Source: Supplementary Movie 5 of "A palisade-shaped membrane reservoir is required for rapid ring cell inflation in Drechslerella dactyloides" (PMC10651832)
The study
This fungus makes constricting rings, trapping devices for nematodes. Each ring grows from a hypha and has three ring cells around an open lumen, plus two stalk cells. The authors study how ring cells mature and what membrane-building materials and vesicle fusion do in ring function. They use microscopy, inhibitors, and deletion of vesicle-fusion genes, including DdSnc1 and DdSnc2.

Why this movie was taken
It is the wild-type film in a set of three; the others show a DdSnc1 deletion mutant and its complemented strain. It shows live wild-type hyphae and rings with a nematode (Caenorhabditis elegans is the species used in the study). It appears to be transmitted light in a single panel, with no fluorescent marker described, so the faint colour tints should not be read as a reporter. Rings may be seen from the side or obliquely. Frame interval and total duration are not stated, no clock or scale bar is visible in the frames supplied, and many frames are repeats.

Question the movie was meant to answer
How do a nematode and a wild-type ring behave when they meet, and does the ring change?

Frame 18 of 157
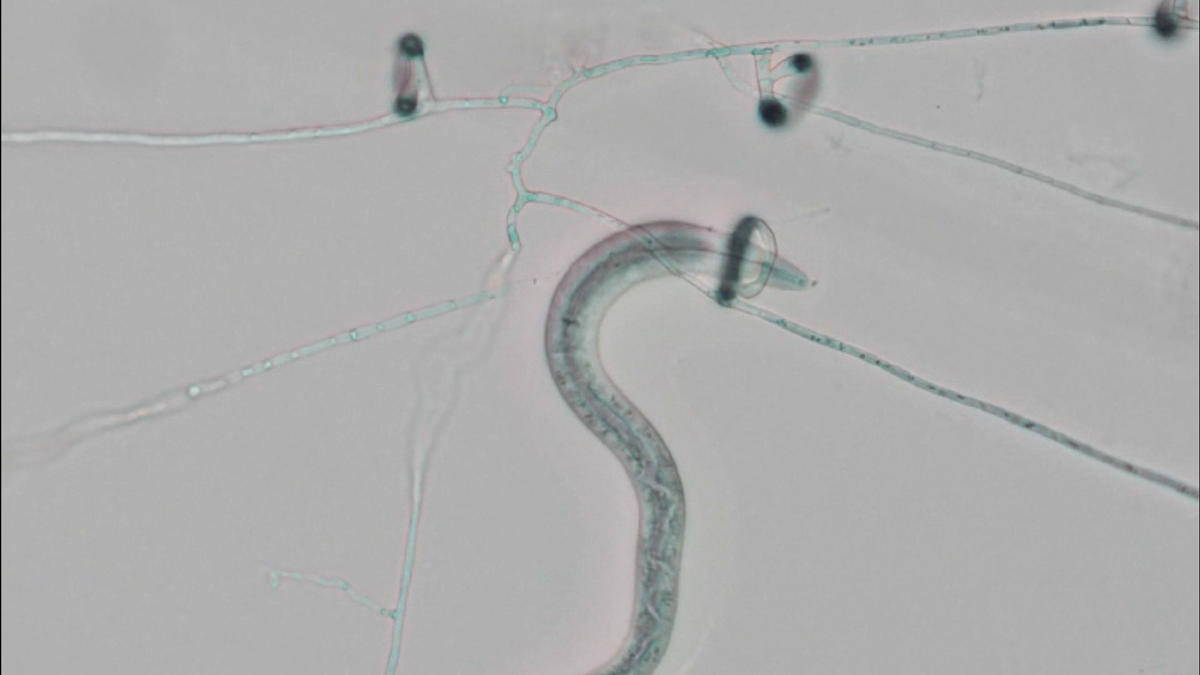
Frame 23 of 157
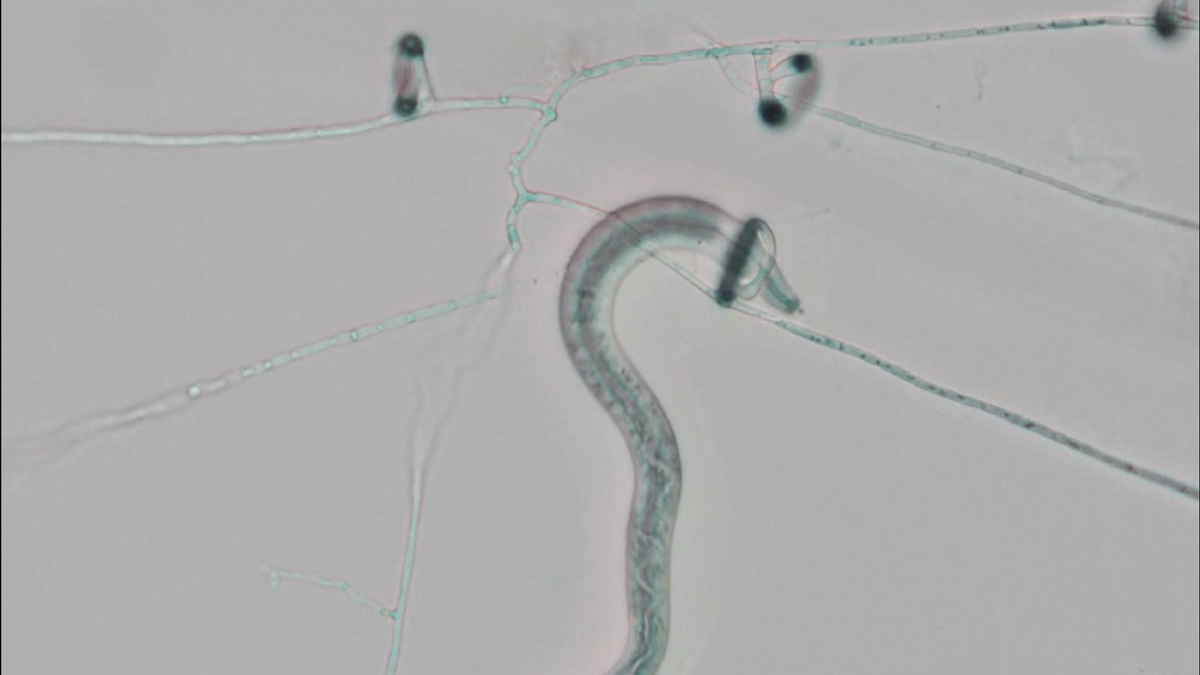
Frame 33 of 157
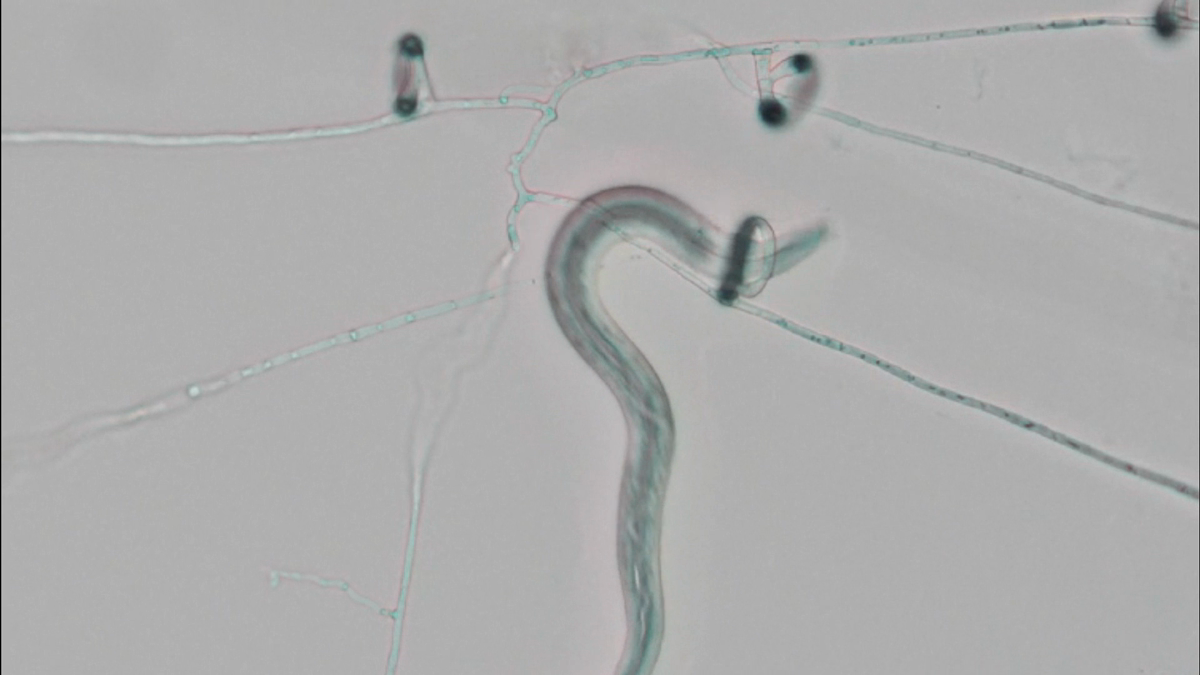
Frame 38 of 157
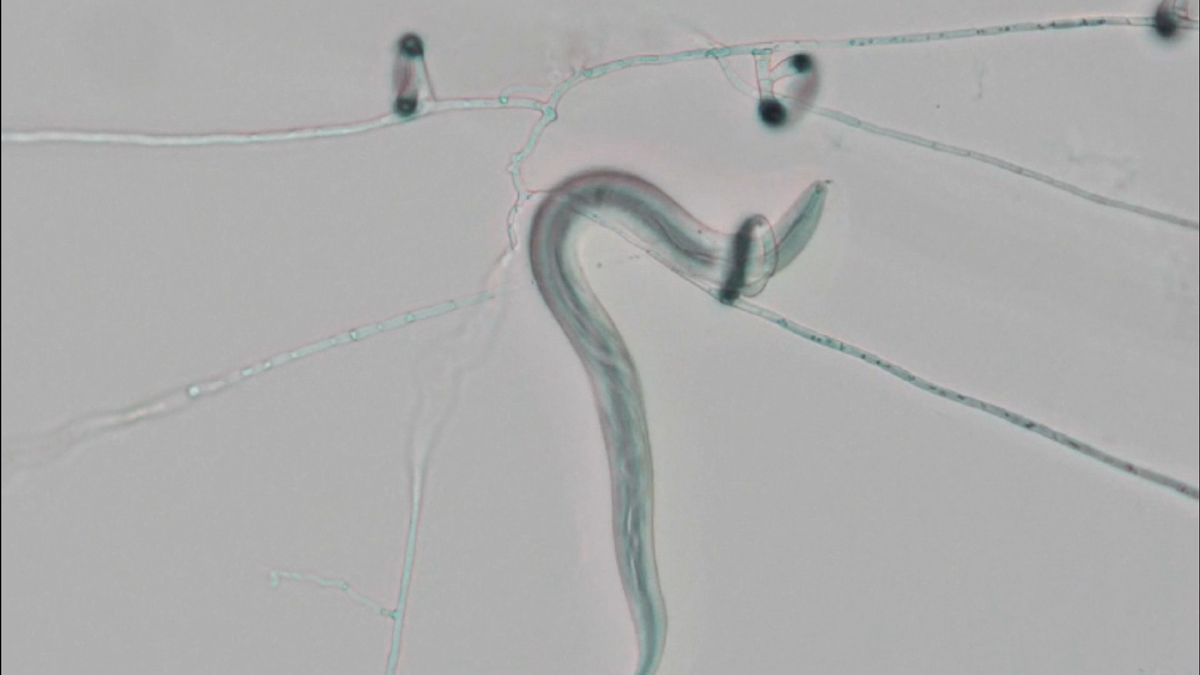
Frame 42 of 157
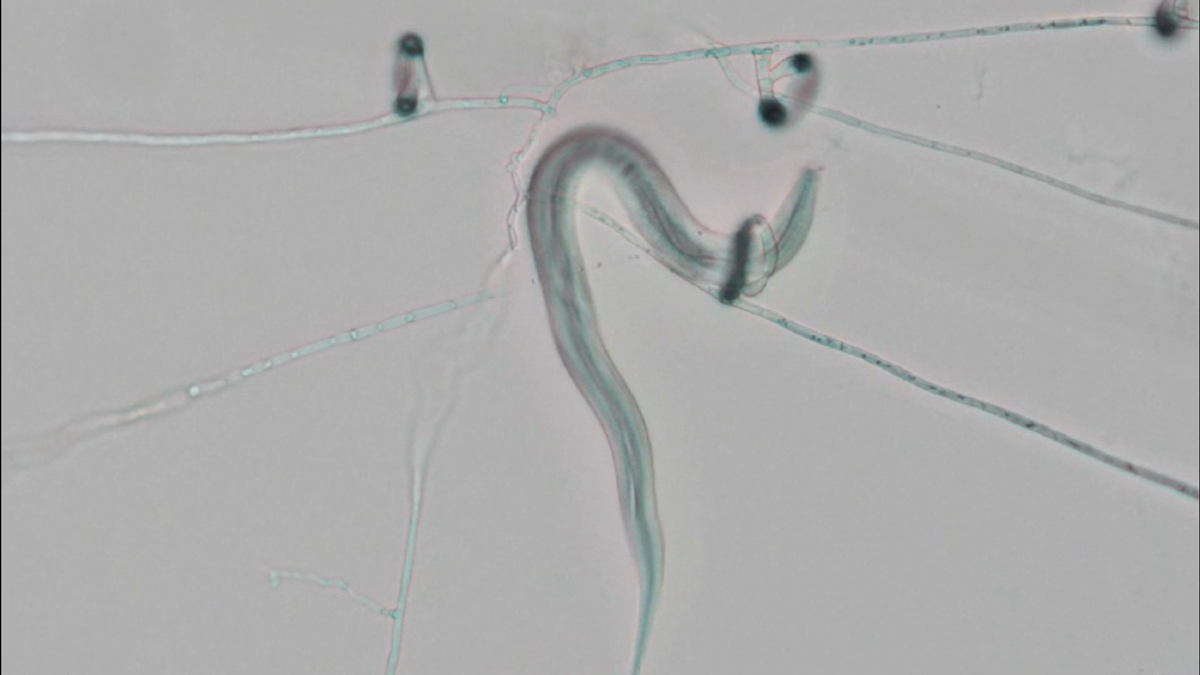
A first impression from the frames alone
Ring stays uninflated through long sliding and wedged contact, then fires in one step. Seen: from head passage at about frame 18 to frame 123 the worm slides, stalls, pushes from the rear and swings its head, while the ring cells keep a narrow dark band. The new form appears at 123-124. Known: closure is usually described as very fast once triggered. Inference: the slow step here is triggering, not swelling. It could be a force threshold, summation of stimuli, slow signalling, or a ring still gaining competence. No frame interval is given and many frames repeat, so the delay has no value in seconds.

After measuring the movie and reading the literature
Fungal ring stays open after worm enters
A fungal snare stayed open while a worm pushed its head and neck deeper through it, then was swollen in the next recorded image; the lag cannot be put in seconds, and the closure looks instantaneous partly because an image is missing at that moment.

What could not be tested comes first: no timestamps or forces are available, so the lag has no value in seconds and the cause of the wait is untested. Lumen fit was measured in one ring only.

A constricting ring is useful only if it closes on a worm already inside, so some interval between entry and swelling is expected. Does this film show more: a long refusal to fire under tight contact, then an all-at-once closure?

The first half holds in outline. The head emerges by frame 14, and the ring keeps its uninflated form until 123; the changed form is present at 124. A worm-free region at the ring base is steady through 119, then makes its two largest changes, 119 to 124 and 124 to 129. Drift is under half a pixel.

Two parts need correction. 'One step' is not established. The file has 58 distinct images, timed exactly on Movie 4's schedule except for eight missing slots, seven after frame 119, including one at the transition. Swelling could have begun unseen, and the second step is as large as the first. In 3 of 3 other firing rings, in Movies 1 and 7, inflation spans several images. Nor was contact shown to be tight throughout. The worm tapers, and the part beyond the ring grows in a rough mask until about frame 87-97, then stalls: 27-37 of the 110 frames from 14 to 124. A lumen slit is visible at 123.

The open interval recurs in 4 of 4 firing rings, though these films were chosen to show capture, one is a complemented strain, and one begins after entry. In 2 of 2 escape films, an immature ring and a DdSnc1-deletion ring, the ring never fires, as the paper states.

So in these four rings swelling follows occupancy, and most occupied frames precede visible swelling. Slow filling of the lumen, summation and signalling latency all remain. A force threshold is not excluded: the worm is nearly still at firing in 2 of 4 rings but bent or moving in the other 2. Ring maturation during the film is unlikely, given about 5 h.

Fig. 4j shows 'Entry' with the ring still open, then 'Capture'; the Methods name rubbing as the stimulus. No latency appears in what I read, and trigger signals are called unresolved. The Supplementary Information was not opened. The nearest opened paper places receptor signalling before a 0.1 s closure. What remains new is small: a frame-level description, without seconds, of known behaviour.

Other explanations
1) Geometry: most of the delay is the tapered worm not yet filling the lumen. For: width and depth grow until 87-97 in Movie 5 (the only ring measured). Against, by eye: Movie 7 changes little in frames 115-135 and the lower Movie 1 ring looks filled well before firing. 45% as main contributor in Movie 5; part of the best explanation, not exclusive of it.
2) Intrinsic signalling latency or summation. For: worm nearly still just before firing in 2 of 4 rings. Against: in the other 2 of 4 the head is moving or sharply bent; force unmeasured. 30%.
3) Momentary force threshold. For: in 2 of 4 rings firing comes with a strong head bend (Movie 5 at 114-123; Movie 1 upper ring). Against: in Movie 5 a bend at 86-92 did not fire it, and 2 of 4 were near-still; static pressing could still be the peak. 25%.
4) Ring gaining competence during the film: 0 observations bear on this ring directly; maturation takes about 5 h, far longer than a plausible film (inference). <3%.
5) Artefact: the abruptness is partly a missing-image artefact; the change itself is not.

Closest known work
Nearest opened: PMC3924618 (D. stenobrocha): contact with the inner surfaces activates receptors, then cAMP/IP3/Ca2+, and 'subsequently' rings inflate within 0.1 s. Same order of trigger then fast swelling; differs in species and gives no lag in passages read. PMC10651832 (source; opened): same event, Entry then Capture, rubbing as stimulus; no latency. PMC9769606 (opened): same species; inflation on entry, large vacuole within about 2.5 s after inflation; concerns the phase after firing. PMC10607529 (opened): calcium uptake genes affect trap formation and inflation; no latency in passages read. PMC9322116 (abstract opening only): DdaCrz1 deletion reduces inflation. From memory, untested leads: Muller 1958, Higgins and Pramer 1967, and Chen et al. 2001, which I believe discuss a short lag; not in the searchable set, so the lag may already be published. Left as new: only a frame-level description of uninflated occupancy in 4 of 4 filmed rings, and the missing images at the transition.

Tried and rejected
Whole-ring dark area as an inflation measure: rejected, it changes as the worm enters (112-436 px before firing). Orientation and size of the dark band: contaminated by the worm. Head tip distance before frame 33: the mask catches the hypha. Free crawling in Movie 4 as a clock: worm speed too variable for seconds. Literature searches for closure lag (also 5 of the 10 allowed unused): none of the hits measured it in its title or opening. Lumen fit was not measured in Movies 1 and 7, so those comparisons are by eye. Movie 2 (development) not opened.

